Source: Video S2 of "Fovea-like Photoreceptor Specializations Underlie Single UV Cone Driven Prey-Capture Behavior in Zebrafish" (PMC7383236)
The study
The authors examine UV-sensitive cone photoreceptors across the eye of larval zebrafish and test what UV vision contributes to visually guided hunting of small prey, using behaviour, imaging, gene expression and modelling.

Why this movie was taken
It is an example recording from the behavioural assay, in which top illumination alternated each minute between UV (374 nm) and yellow (507 nm) LEDs of equal power; this clip is under UV. One 7 days post-fertilisation larva is head-mounted in 2% low-melting-point agarose in a 35 mm dish, with eyes and tail free to move, and seen from above in a single panel. Free-swimming Paramecium caudatum appear as dark moving dots. There is no fluorescent marker; the image is greyscale, made with infrared (940 nm) light from below. The assay was filmed at 30 Hz; no clock is printed and playback speed is not stated. The genotype is not given for this clip. The long dark lines around the fish are not explained. Scale bar 2 mm.

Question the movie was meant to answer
Does a head-fixed larva react to paramecia swimming near it under UV light, and if so, when and with what movements of the eyes and tail?

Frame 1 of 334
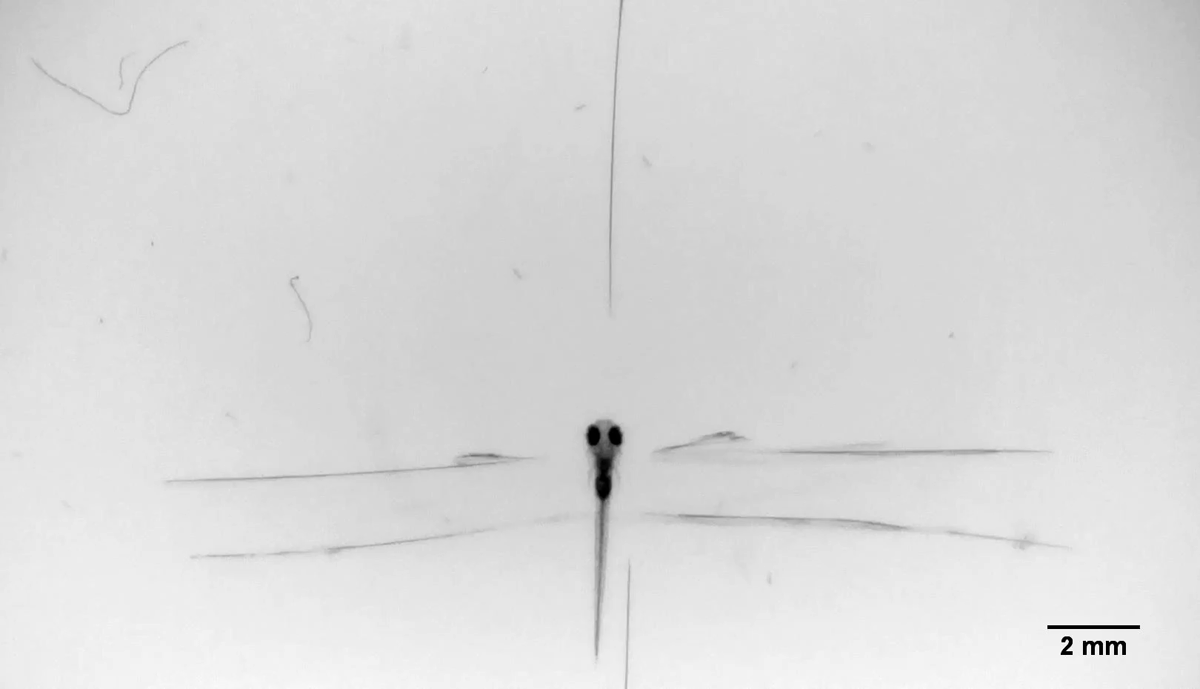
The system is a small visual hunter: a 7-day-old zebrafish larva whose retinas, midbrain and spinal motor circuits must turn a tiny moving target into a capture manoeuvre. In other work on larvae, retinal ganglion cells carry prey signals to the optic tectum and a pretectal area. Commands from these regions rotate both eyes toward the nose, widening binocular overlap ahead, while hindbrain and spinal circuits bend the tail to steer toward prey. Paramecia are nearly transparent but scatter short-wavelength light, so under the UV lamp they may stand out as bright specks to UV cones. The fish probably cannot use the 940 nm light that forms our image. Agarose holds the head while leaving eyes and tail free, so a hunting decision can be read as eye convergence and tail bends even though the fish cannot advance.

At this moment the larva appears to be at rest, with no sign of hunting. Its eyes, dark with pigment-epithelium melanin, lie with their long axes almost parallel to the body, and its tail trails nearly straight. Several small dark bodies, probably paramecia, are scattered in the water, none just in front of the snout. One frame cannot show which are swimming, or whether the fish has noticed any.

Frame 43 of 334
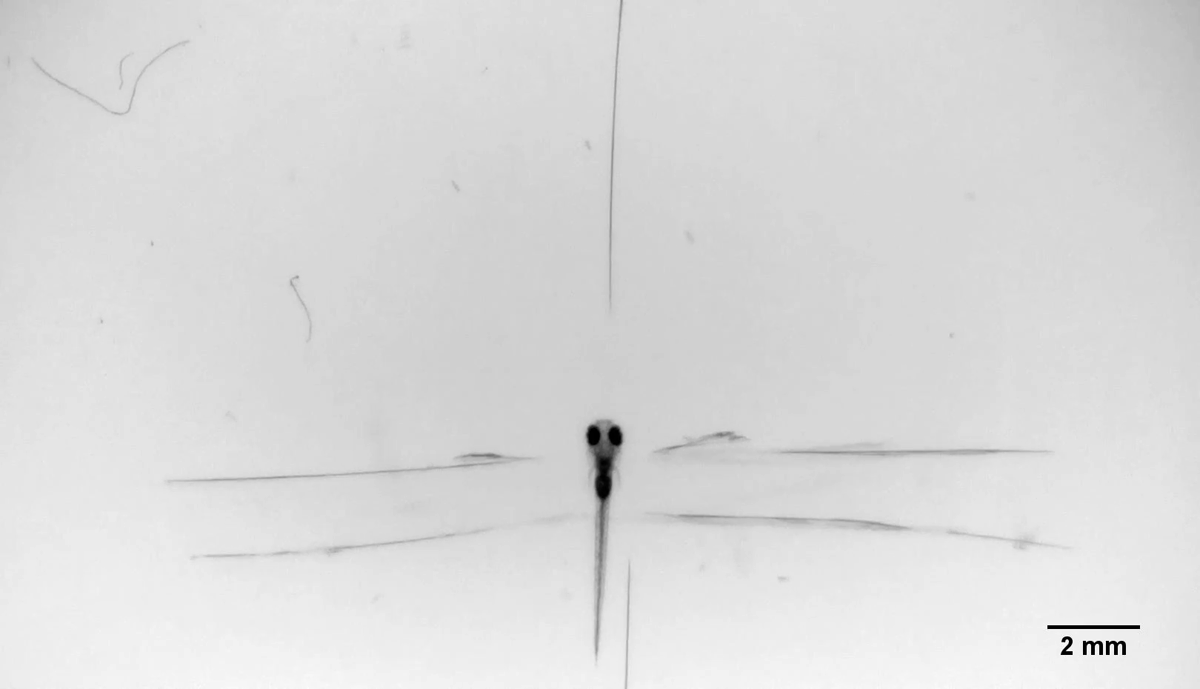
The larva stays in its resting state while its prey swim, so no hunting command has reached the eye or tail muscles. The eyes keep their near-parallel, unconverged pose and the tail stays straight, even though moving targets are crossing the water ahead and to its right.

The drifting bodies can now be identified as live paramecia: each is driven by its cilia along its own smooth path, which a shared water current would not produce. One ahead and to the fish's left swims about 2 mm farther away, while one ahead and to the right swims about as far toward the fish but is still more than 4 mm from the snout. A fainter one, also from the right, comes closer, from just over 4 mm to about 2 mm, and is now level with the right eye. At about 30 frames per second, these speeds are roughly 1–2 mm/s, plausible for *Paramecium*.

In other work, larvae start hunts at prey that is on average about 1.5 to 4 mm away [PMC3650304]. Distance can therefore explain why the first two draw no response, but not the faint one, whose sideways position or hidden depth may make it a weak cue. Stillness cannot show whether the fish has seen any of them.

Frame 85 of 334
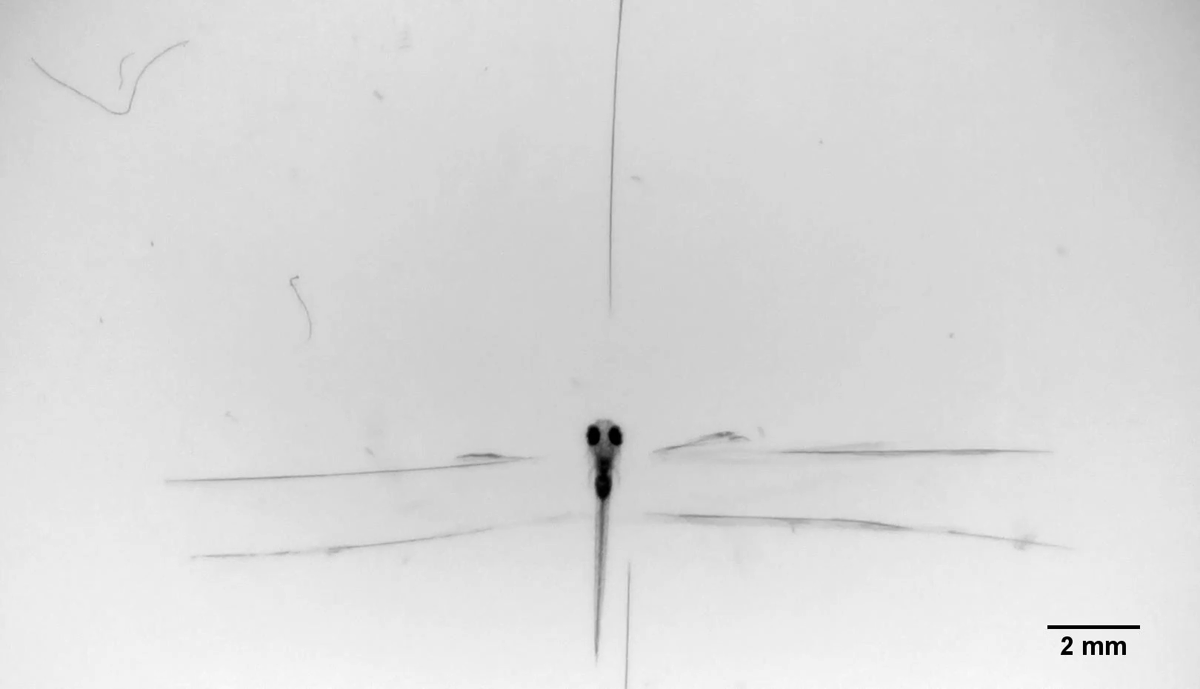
A paramecium now swims through the space just ahead of the larva, yet the hunting circuits issue no visible command. It is the faint, blurred swimmer that was level with the right eye: it passes about half a millimetre in front of the snout (horizontally) and ends about 1 mm ahead and to the left, at nearly 2 mm/s. The eyes stay unconverged and the tail straight throughout.

The pass further weakens distance as the reason for the stillness. The view from above hides depth, and the blur suggests this paramecium swims well above or below the head, perhaps outside the retinal region best suited to prey. Its image may also have been too large or fast at closest range, or the larva's drive to hunt may be low. A delayed reaction is still possible, because only about a third of a second has passed since it crossed the midline.

Meanwhile, another paramecium several millimetres ahead turns toward the fish's right, steering itself independently.

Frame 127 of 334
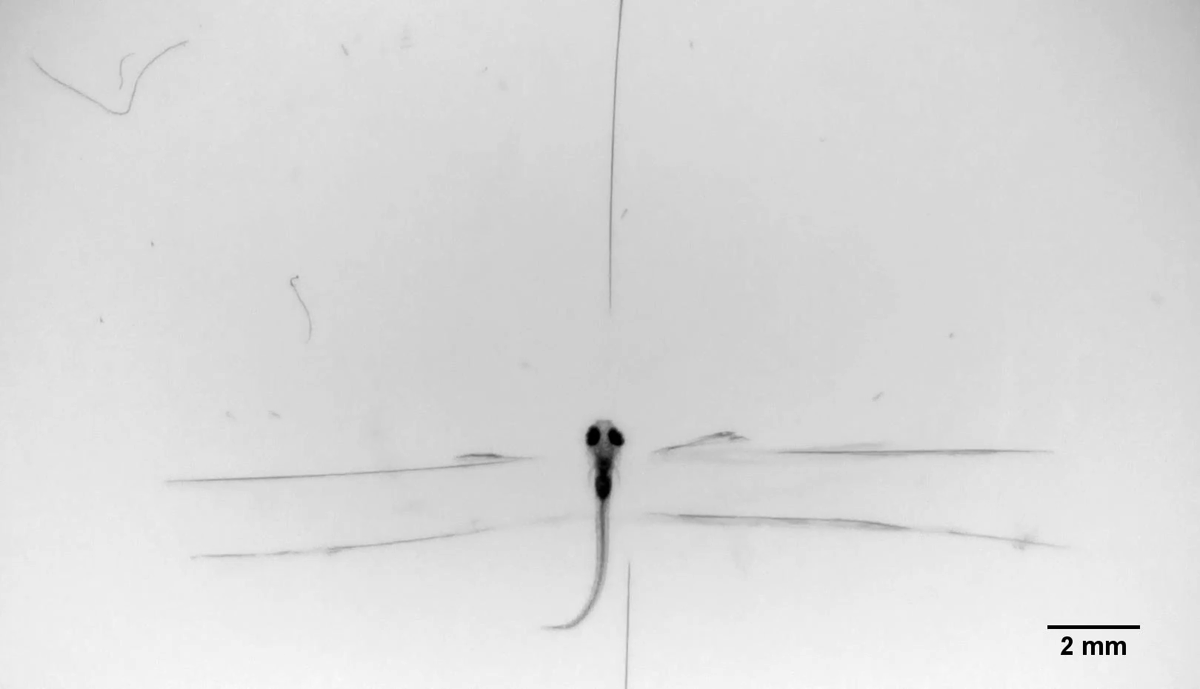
The larva now begins what looks like a hunt, with its brain driving eyes and tail together. Both were still until within the last quarter second. Now the right eye has swung its front end toward the nose, the left eye has moved much less, and the far half of the tail hooks to the fish's left while the trunk stays nearly straight.

The likely target is the paramecium that crossed the snout. It slowed, then sped up again, and is now about 2 mm away, ahead and to the left. The unequal eye rotation probably combines convergence with a leftward gaze shift. The caudal bend resembles the J-turn of other larvae, which would orient a free fish toward prey; an escape usually bends the whole body.

This delayed response weakens my suggestion of low hunting drive. Tectal or pretectal activity may have crossed threshold only as the prey's position, speed or depth became suitable, though one bend cannot exclude a spontaneous turn.

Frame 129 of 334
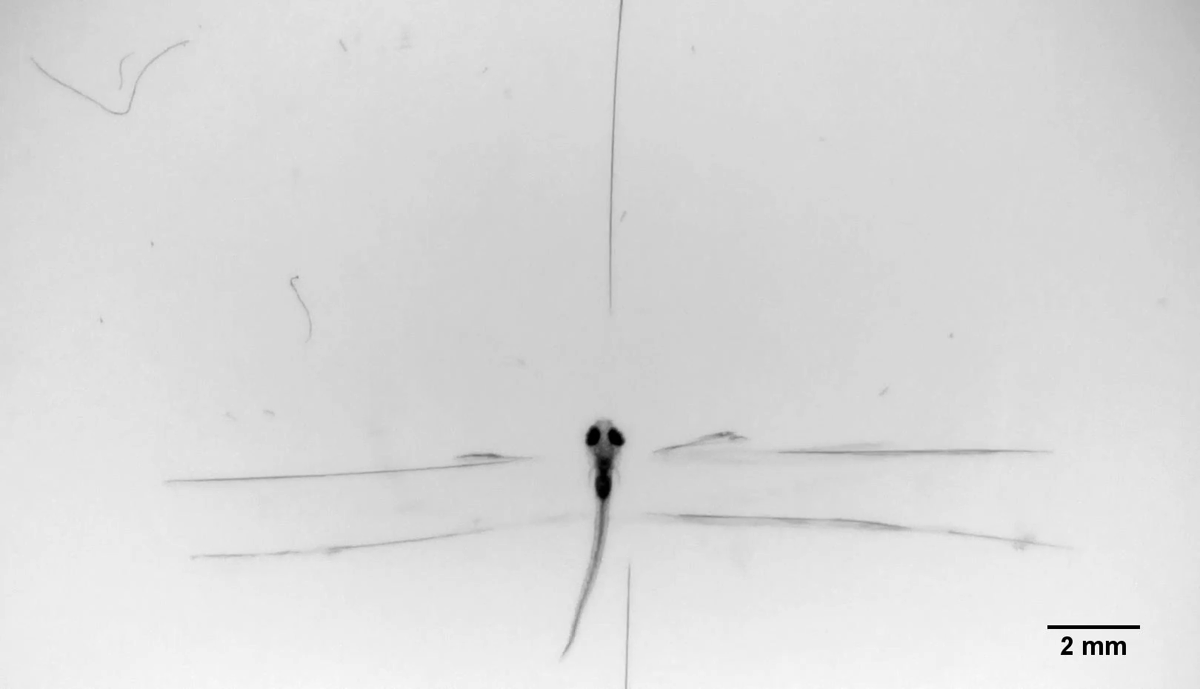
The larva is releasing the leftward tail bend while its eyes finish converging, so the steering movement is ending but the hunting gaze persists. Within about 67 ms the hook opens smoothly, leaving the tail nearly straight but still slanting left. The left eye turns about 4° further toward the nose and the right about 3°, bringing the angle between them to roughly 43°, against about 5° at rest. The left eye has therefore followed the right with a short lag and a smaller turn.

The tip straightens while the middle of the tail leans slightly more to the left, so this is not a simple rewind of the whole bend. Left-side muscle near the tip is probably relaxing, helped by elastic recoil or right-side contraction; the movie cannot separate these. No strong opposite bend has appeared.

In other larvae, eye convergence outlasts individual tail movements during a hunt. Such persistence here would favour hunting over a spontaneous turn, though 67 ms is too short to be decisive. The likely target, faint ahead and to the left, is no closer: the fixed head prevents the manoeuvre from bringing it nearer.

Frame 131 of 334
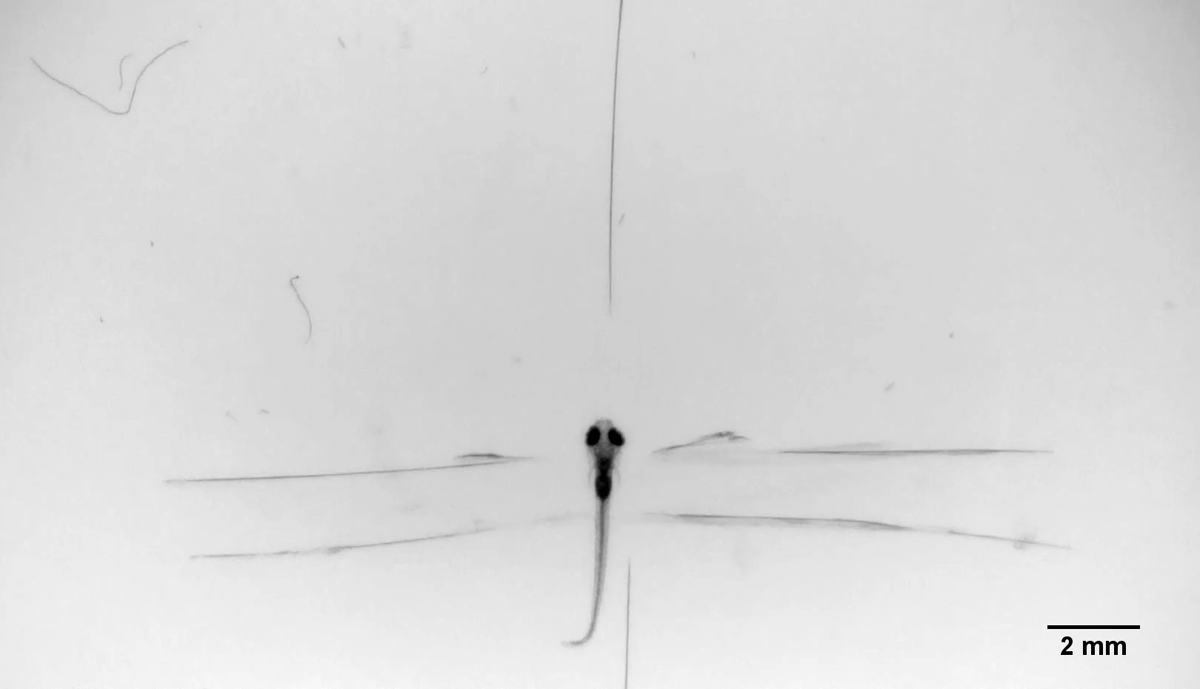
The larva has not finished steering: it bends the end of its tail to the left again while its eyes stay converged. This corrects my earlier reading that the movement was ending; the opening was a pause between bends. Over about 67 ms the middle of the tail swings back toward the midline as the tip curls left, ending nearly at a right angle to an almost straight trunk.

Left-side muscle near the tip is probably contracting again, although water drag on the tip as the tail swings right could add to the hook. Repeated bends to one side, confined to the far tail, match the J-turns of other hunting larvae and argue further against an escape. At 30 Hz, a brief rightward bend could be missed.

The likely target remains just over 2 mm away, ahead and to the left. With the head fixed, the steering cannot center it, so an unresolved visual error may be sustaining the command.

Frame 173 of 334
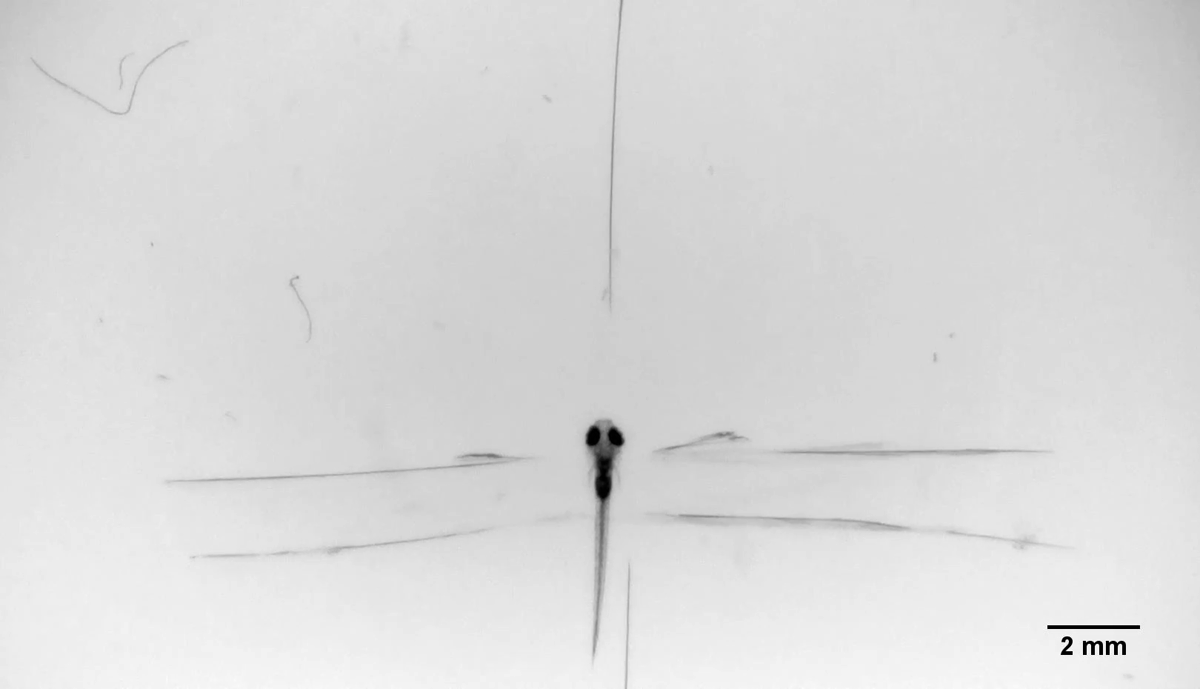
The larva has stopped steering but still holds its hunting gaze. The tail hook opens within about a quarter second, the remaining leftward lean fades over the next quarter second or so, and the tail then stays nearly straight. The eyes remain converged throughout these 1.4 s. This persistence strengthens the case for hunting over a spontaneous turn. Eye muscles are probably receiving sustained drive, while tail commands come as brief bouts; a very short bend could have been missed.

The likely target has escaped rather than been centred: it swims from just over 2 mm to about 4 mm away, still ahead and to the left. Its bearing barely changes, which weakens my suggestion that an uncorrected visual error sustains the steering. Its shrinking retinal image may have dropped below what triggers another bout, or the failed turn may have stalled the sequence.

Meanwhile, another paramecium swims down the midline and is now nearly 3 mm from the snout, a possible new target, but no visible response follows yet.

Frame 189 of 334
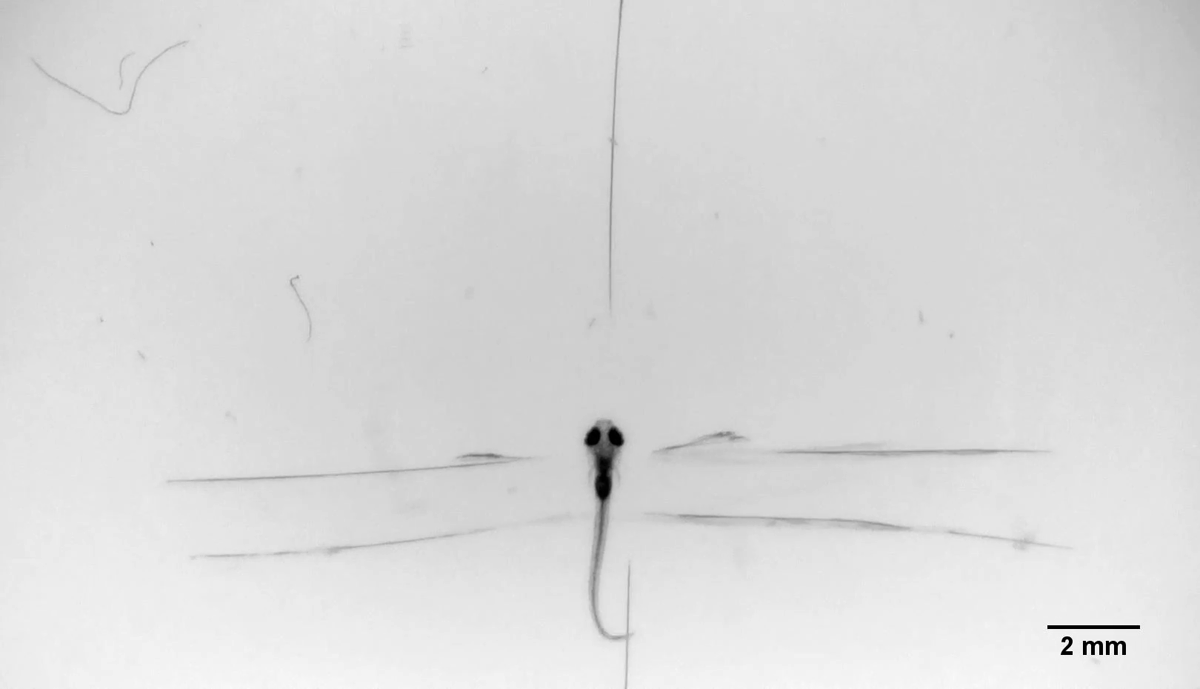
The larva resumes its tail bouts while still converged and now reverses steering, with gaze and tail shifting right together, so the hunting state has outlasted the first target's escape. First comes a brief two-sided swing with the eyes still: the tail tip flicks slightly right, hooks left by 0.1 s, flicks back and lies straight by about 0.23 s. After roughly 0.25 s of stillness, the tip bends left for one frame and then hooks strongly to the right, almost at a right angle to the trunk. In that same 33 ms step the left eye turns about 11° further toward the nose. This weakens my suggestion that the failed turn had stalled the sequence.

Right-side muscle in the far tail is probably contracting under a new lateralised command. A left eye turning nasally while the right eye holds shifts gaze rightward and deepens convergence from about 37° to 47°. In other larvae, the eye opposite the prey converges first and the second swim brings in the other eye [PMC3650304], so the left eye could instead be completing that second step.

The midline paramecium has approached to about 2 mm but drifted slightly left, so it poorly explains a rightward turn. A fainter swimmer, about 2.5 mm ahead and moving to the right, fits better. A switch of target is therefore plausible, but the hook could also be one phase of a left–right swim stroke undersampled at 30 Hz.

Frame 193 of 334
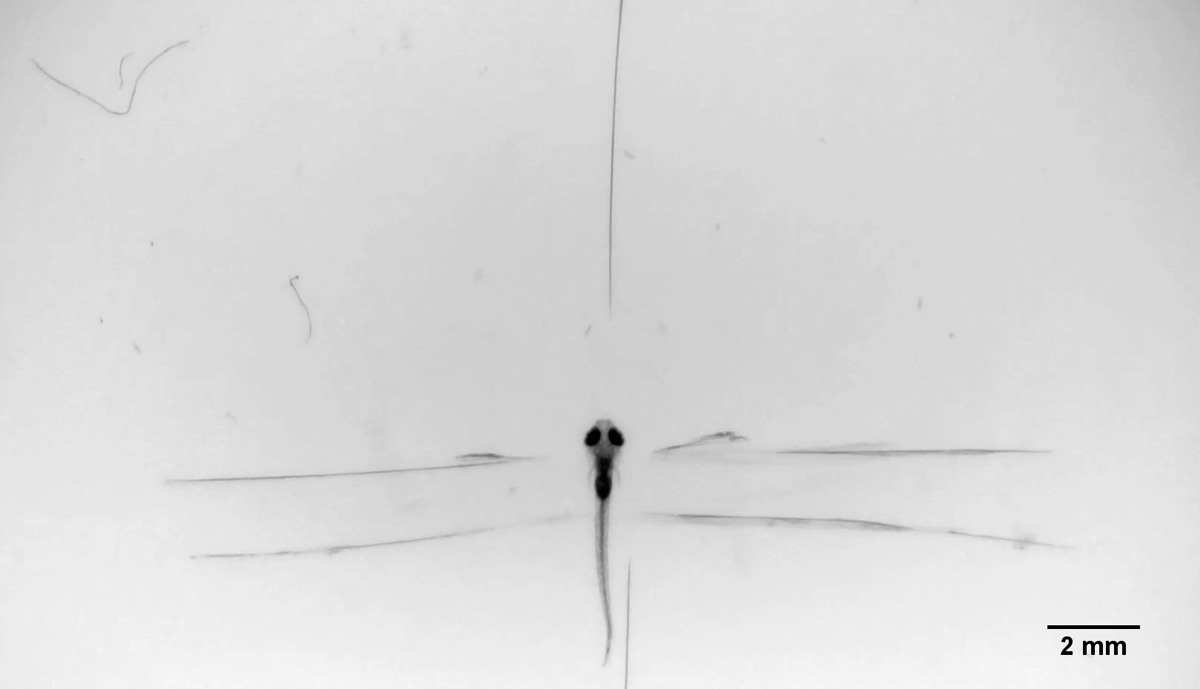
The larva releases its rightward hook while converging its eyes still further, so the hunting gaze deepens even as this steering bend ends. The hook barely loosens over the first 33 ms, swings open over the next 67 ms, then slows, leaving the tail nearly straight with a slight rightward slant. Right-side muscle is probably relaxing, with elastic recoil or left-side contraction drawing the tail back and water drag damping it.

Only the tip turns back, by about 15° to the left, so no strong counterbend is visible. In other larvae, however, prey-capture tail beats run at about 30 Hz [PMC3650304], as fast as this filming, so my alternative that the hook was one phase of a left–right swim stroke stays open.

The right eye now turns about 7° further nasally while the left holds its new position. The two eyes are almost equally converged, with more than 50° between them, which would bring more of the water ahead into binocular view. The faint swimmer ahead and to the right moves about 0.4 mm, further to the side and slightly closer, while the near-midline paramecium approaches to about 2 mm and drifts left. The rightward swimmer therefore remains the better candidate target, but the fish's choice is still an inference.

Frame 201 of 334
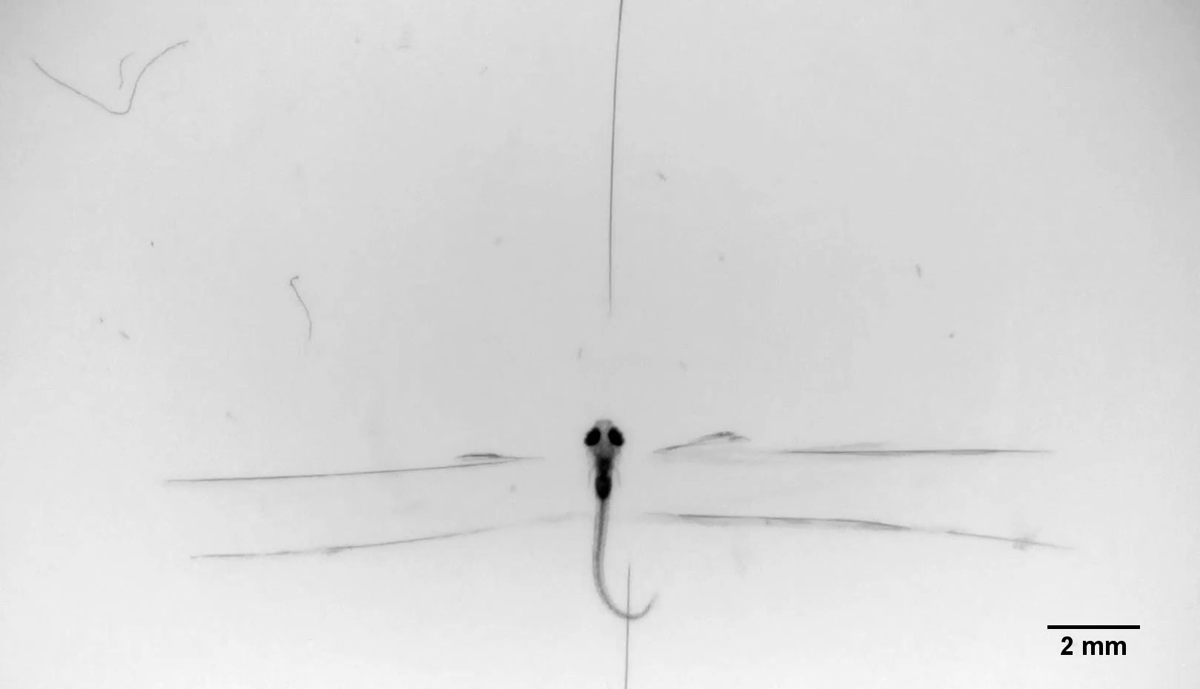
The larva steers right again, so the last hook was not an isolated bend but one in a series of rightward commands within the same hunt. The tail tip first flicks right for no more than about 100 ms, then the tail stays nearly straight, slanting right, for about 0.1 s. Within a single 33 ms step it then curls into a deeper J, its tip pointing partly forward while the trunk stays nearly straight. That speed points to active contraction of right-side muscle in the far tail, probably driven by another burst from hindbrain and spinal circuits.

The eyes stay converged, but gaze moves slightly right. The right eye eases outward by about 4° over the interval, and the left eye turns about 3° further nasally in the same step as the J. The faint swimmer ahead and to the right comes to about 2 mm, its bearing swinging from roughly 30° to over 50°, so a stronger turn with a rightward gaze shift fits chasing it. The other paramecium, ahead and slightly left, is now closer, about 1.5 mm, yet draws no leftward bend. This favours a rightward target, although depth is hidden and fast counterbends could be missed.

